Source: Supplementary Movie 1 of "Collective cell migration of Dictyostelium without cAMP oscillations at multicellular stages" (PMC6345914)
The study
The authors starve the social amoeba Dictyostelium discoideum so that it enters development, and use live imaging to follow the level of cAMP inside the cells at successive stages. cAMP is also secreted and acts as a chemical signal between cells.

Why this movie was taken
It covers the early hours after food is removed, in a large population of cells on agar. The cells (apparently wild-type Ax2; the caption names no mutant or drug) express Flamindo2 in the cytosol, shown in green. Flamindo2 gets dimmer when cAMP rises and brighter when it falls; local brightness can also depend on how many cells are present. Single panel, epifluorescence, one image every 20 s, taken 3 to 7.5 h after starvation. The printed clock (h:min:s) runs from 00:00:00 to 04:30:00, so zero is about 3 h after starvation. Scale bar 1 mm.

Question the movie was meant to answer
How does the cAMP signal behave over time and space across the population in this period, and how does the arrangement of the cells change, if at all?

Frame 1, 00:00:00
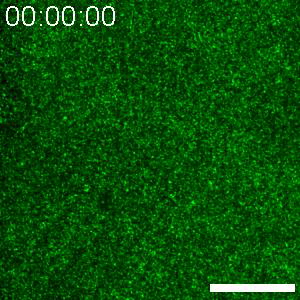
The population is a lawn of Dictyostelium amoebae about 3 h into starvation, when cells are switching from solitary feeding to collective development. From other work, starved cells build up a cAMP relay: extracellular cAMP binds the receptor cAR1, which through G proteins activates the adenylyl cyclase ACA. New cAMP rises inside the cell, and some is secreted to excite neighbours. Receptor adaptation and the phosphodiesterases PdsA (outside) and RegA (inside) then end the pulse, leaving a refractory period. Coupled across a lawn, this relay can carry waves over millimetres, and cells crawl up each oncoming gradient. Cytosolic Flamindo2 reads the internal half of the loop, dimming as cAMP rises, so a synchronous pulse should appear as a dark band or patch.

At this moment the cells are spread as a nearly even, fine-grained layer, with no streams or mounds, so aggregation has not begun. Flamindo2 shows no dark band, ring or spiral, giving no sign of coordinated cAMP elevation at the millimetre scale. The mild patchiness probably reflects local cell density or reporter expression. One frame cannot exclude weak or unsynchronised pulses in single cells, or a lawn caught between pulses; the time course must decide that.

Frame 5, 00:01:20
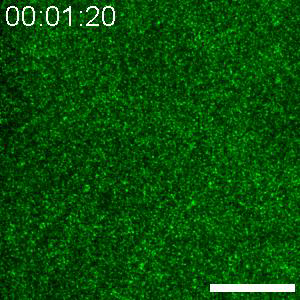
The lawn stays quiet at the population scale: over these 80 s the cells show no coordinated cAMP rise, since Flamindo2 neither dims nor recovers in any coherent band or patch, and the fine-grained changes are no larger than frame-to-frame flicker. In other work, relay waves in aggregating Dictyostelium travel a few hundred micrometres per minute, so a strong one crossing this field should have shifted noticeably. Pulses at this stage typically recur every several minutes, however, so the interval is too short to rule out a lawn resting between pulses or weak, unsynchronised firing.

The cells also keep their even spread. Amoebae crawling at roughly 10 µm per minute would move only about a cell length, too little to redistribute the layer. Several brighter spots and the dimmer margin persist, which supports the earlier reading that this patchiness reflects cell density or reporter expression rather than cAMP pulses.

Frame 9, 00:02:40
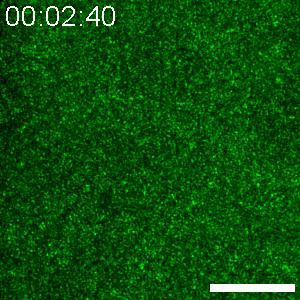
The lawn remains quiet at the population scale. Over another 80 s, Flamindo2 shows no dimming that spreads or recovers as a band or patch, and the small regional differences in brightness are no larger than flicker, so there is still no evidence of a coordinated cAMP rise. The quiet record now spans 2 min 40 s. In other work an internal cAMP pulse lasts roughly a minute or two, so a strong pulse shared across this field should have been caught had it begun early in this window. The span is still shorter than the usual interval of about 6 min between pulses, so the cells could be between pulses, or their relay could still be too weak to couple them. Small, unsynchronised pulses would be averaged out at this magnification.

The amoebae also keep their even spread, and several brighter spots hold their positions, as expected if no guiding wave has yet drawn cells together.

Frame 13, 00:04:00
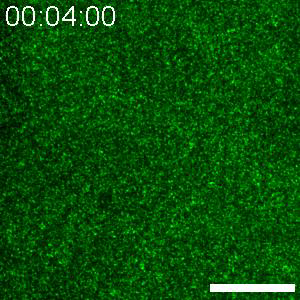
The lawn still shows no coordinated cAMP signal. Flamindo2 dims in no front, ring or patch that spreads and recovers over these 80 s, and the slight regional differences come and go within the flicker. The amoebae also keep their even spread, with several brighter clusters staying in place, so nothing yet points to directed movement.

Four quiet minutes make a strong pulse shared across the field during this time unlikely, but they do not quite cover one typical firing interval, so a resting phase remains possible. The other explanation is that the relay is immature. In other work, cells at about this stage are still raising their cAR1 and ACA levels, and a cell with too little of either responds weakly to a neighbour's cAMP, so a local pulse dies out before it spreads. These cells are probably near that stage, but the frames cannot separate the two explanations.

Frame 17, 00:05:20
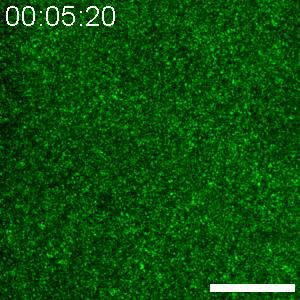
The lawn did not visibly change: Flamindo2 dims in no patch or band that spreads or recovers over these 80 s, so the cells still show no coordinated cAMP rise, and the amoebae keep their even spread with the same few brighter clusters in place.

The quiet record now spans 5 min 20 s, close to one typical firing interval of about 6 min in aggregating cells. A strong, field-wide rhythm at that period is therefore becoming harder to reconcile with a simple resting phase, and a relay still too weak to couple neighbours looks somewhat more likely. It is not settled, because in other work early pulses are often spaced more widely than later ones. Individual cells could also be firing weakly and out of step, since their separate dimmings would be lost in the grain at this magnification.

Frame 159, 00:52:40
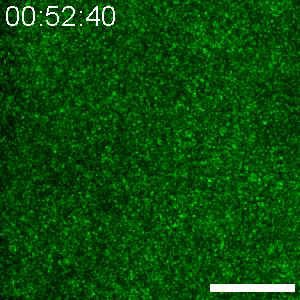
The lawn's cells have begun to fire weakly together, almost 4 h into starvation. Flamindo2 first dims coherently near 00:33, when small patches of cells go dim, spread over about a third of the lawn within two minutes and recover by 00:38. A second episode follows from about 00:42 and a third from about 00:50, so the lawn fires roughly every 9 to 10 min, and each dimming is under 10%. Over the last five minutes the dim zone passes around the middle of the lawn from one side to the opposite one, anticlockwise, while a separate dim patch appears near the edge. This is a relayed cAMP rise and fall, still patchy.

It probably reflects cells gaining enough cAR1 and ACA to answer their neighbours, with adaptation and PdsA and RegA ending each response. In another Flamindo2 study, the first waves at about 4 h likewise grew from cells that fired spontaneously and joined up (PMC10027319). The amoebae remain evenly spread, without streams or mounds. The fine pattern of brighter spots has largely changed, but with no net drift toward any centre, so individual cells have probably wandered.

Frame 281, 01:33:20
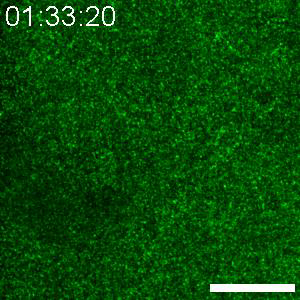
The cells now relay a cAMP wave that circulates around the middle of the lawn, about 4.5 h into starvation. Flamindo2 dims in a broad band with a free inner end; the band turns anticlockwise, returns in about 7.4 min and advances at roughly half a millimetre per minute, far faster than crawling, while cells behind it brighten again. What looks like a dim area crossing one side and another arising opposite is this one band coming round.

Its circulation has become steadily more regular over these 40 min. The interval between pulses has shortened from about 9 min, and the dimming has deepened from about 10% to 20%, so more cells probably have enough cAR1 and ACA to answer a neighbour, and answer more in step. A second source away from the centre also fired, most clearly as an expanding ring near 01:20, but by 01:33 the circulating band sweeps over that place. In other work, spirals override circular waves because they fire more often (PMC10027319).

A small spot stays dark throughout and is probably sparse in cells. The amoebae remain evenly spread, without streams or mounds, so coordinated signalling is running well before any aggregation is visible.

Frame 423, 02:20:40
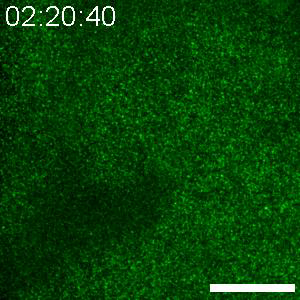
The lawn's rotating cAMP wave has matured into a clear spiral, about 5 h 20 min into starvation. Cells dim Flamindo2 in a broad band with a free inner end, which turns anticlockwise around the middle of the lawn and returns to its starting position in about 6 min, sooner than the 7.4 min of 47 minutes earlier. Its outer arm still advances at roughly half a millimetre per minute. Cells stay dim for about a minute and a half, and the dimming has deepened from about 20% to 35%.

Stronger contrast probably reflects a larger, better synchronised ACA response. A spiral needs no pacemaker: the broken wave end curls into cells that have recovered from adaptation, so the wave re-excites its own path. Cells in a zone about 0.4 mm across at the centre of rotation pulse only weakly, as expected where all phases of the wave meet.

The small dark spot persists when the band is elsewhere, supporting sparse cells there. The amoebae are still without streams or mounds, so organised rotation precedes visible aggregation; repeated waves now give them a directional cue.

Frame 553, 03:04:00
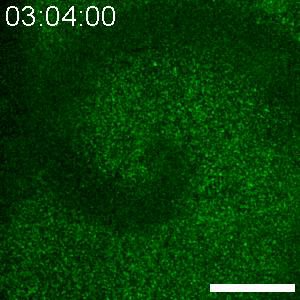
The lawn still runs a single anticlockwise cAMP spiral, now about 6 h into starvation, and the cells carry it faster and in a tighter coil. The free inner end returns in about 5 min, down from 6, and the weakly pulsing core it circles has shrunk from about 0.4 mm to roughly 0.1 mm across. Cells dim Flamindo2 in a sharper band that curls most of a turn within the field, with its outer arm moving at roughly 0.4 mm per minute. Cells near the centre brighten and are dimmed again by the next pass, so they recover from adaptation within each turn.

In other work, repeated cAMP pulses induce aggregation genes, including the one for cAR1 (PMC10730084), and circulating waves make cells more excitable, which speeds the circulation further (PMC10027319). That feedback probably strengthens each response and lets the wave end turn more tightly.

The amoebae still form no streams or mound, even at the core. Their fine pattern has nevertheless begun to creep toward the core, at about 1 µm per minute, so gathering is starting well behind the signal. Cells probably move up the gradient mainly during each brief wavefront.

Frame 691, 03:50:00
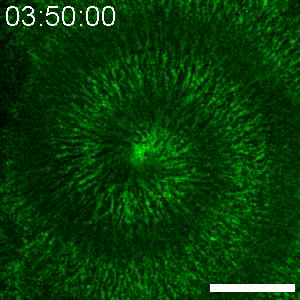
The lawn has moved from signalling into aggregation, about 6 h 50 min into starvation: the repeated cAMP waves have drawn the amoebae into radial files pointing at the spiral's core. Radial order first appears about 03:15 and grows steadily, while the cell pattern moves inward at a net 2 to 3 µm per minute. Many streaks are 0.1 to 0.2 mm long, too long for single cells, and they stay in place as Flamindo2 dims and recovers, so they reflect rearranged cells. In other work, elongated cells release cAMP from their rears, recruiting followers head to tail, and adhesion holds the files together; that is probably happening here.

The same anticlockwise spiral persists but is coiled more tightly. It returns in about 4 min, down from 5, with arms slightly under 1 mm apart moving at about 0.24 mm per minute. Cells are excited sooner after each pulse, and incomplete recovery probably slows the wave, as other work infers (PMC10027319).

The brightest Flamindo2 still circles within a small central zone, so it partly reports cAMP phase. Even at its dimmest, though, that zone is about as bright as the surrounding lawn at its brightest, so cells are crowding there. No compact mound is distinct yet.

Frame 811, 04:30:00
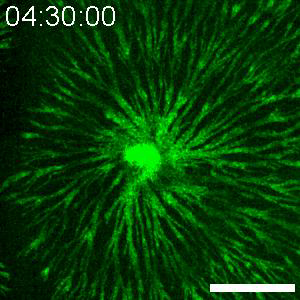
By about 7.5 h into starvation, the amoebae have gathered into one central mass, a probable early mound, fed by radial streams. In these 40 min the short files have become streams many cells long, with thinner branches joining toward the centre and depleted gaps between them. The stream pattern moves inward at only 2 to 3 µm per minute net, about 0.1 mm in this time, although single cells may travel faster along the streams. The mass, now about 0.4 mm across, is therefore probably built mostly from nearby cells. Adhesion proteins such as CsaA and the Tgr proteins probably help bind the streams.

The relay continues as the cells gather. The anticlockwise spiral still runs through the streams: Flamindo2 dims and recovers along them about every 3.3 min, in arms about 0.6 mm apart that travel outward at roughly 0.2 mm per minute while the cells travel inward. In the last ten minutes the innermost turn becomes uneven: cells on one flank of the mass miss a clear dimming near 04:21, and over the final 80 s they dim too fast for cells to have left. Flamindo2 is saturated in much of the mass, so its brightness mostly reports packed cells and cannot show low cAMP there.

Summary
Starved Dictyostelium amoebae couple through a cAMP relay: each cell answers external cAMP by making and secreting more, then adapts and recovers. Flamindo2 reports the internal rise by dimming. For about the first half hour the lawn was evenly spread, with no clear shared signal. Weak shared pulses began near 00:33, about 3.5 h into starvation, and recurred every 9 to 10 min. From about 00:43 the dim zone tended to travel anticlockwise around the middle of the lawn, and by 01:33 it was a free-ended band turning in 7.4 min, while a second source had fired a ring near 01:20.

The spiral matured and quickened without a break, to 6 min at 02:20, 5 min at 03:04, 4 min at 03:50 and about 3.3 min near the end. Its arms slowed from about 0.5 to 0.2 mm per minute and closed to 0.6 mm apart. The cell pattern began creeping inward by about 03:00, radial order appeared from about 03:15, and by 04:30 streams fed a central mass. Growing cAR1 and ACA levels probably drove the onset and quickening. Repeated waves probably steered the cells inward, since the gathering centres on the spiral's core.

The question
The movie answers this clearly for the overall pattern. The cAMP signal goes from no detectable coordination (00:00:00 to 00:05:20), through weak, patchy waves from about 00:33 (seen at 00:52:40), to one circulating wave (01:33:20) that becomes a persistent spiral (02:20:40 onward) and still runs at 04:30:00. The dimming deepens from under 10% to about 35% by 02:20, before gathering is visible. The cells stay evenly spread until about 03:00, then form files (03:50:00), streams and a probable mound (04:30:00). Coordinated signalling therefore precedes visible rearrangement by more than two hours.

The movie answers only partly how the spiral arose: the rotation emerges gradually from faint, patchy waves, so the first wave break cannot be pinned down. It also cannot show whether single cells fired earlier. Inside the final mass, saturation hides the signal. The order of events suggests causation but does not prove it.

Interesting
1. The spiral's core pulses weakly, and shrinks. At 02:20 a zone about 0.4 mm across at the centre of rotation shows little dimming; by 03:04 it is about 0.1 mm. Its average brightness matches its surroundings, so the cells are probably not sparse but sit at intermediate cAMP or out of phase with each other. Sure of the pattern, fairly sure of the location at the rotation centre, unsure what single cells do. A shrinking core was also tracked in other work (PMC10027319). Test: image single cells in the core with a cAMP-insensitive reference.

2. The period falls from the first pulses, roughly 9 to 10 min to 5 min, before the cells have visibly gathered, and then on to 3.3 min. Crowding therefore cannot explain the early part. In other work, circulation itself raises excitability, and models based on cell density failed (PMC10027319). Sure of the trend, unsure of the cause here. Test: pace cells at a fixed interval with a light-activated cyclase and ask whether their recovery still shortens.

3. Gathering looks slow. The stream pattern converges at only 2 to 3 µm per minute net, below typical crawling speed, as if cells advance only during part of each wave. Moderately sure of the rate, unsure for single cells, which may slide faster along the streams. Test: track sparsely labelled cells and align each step to the Flamindo2 phase.

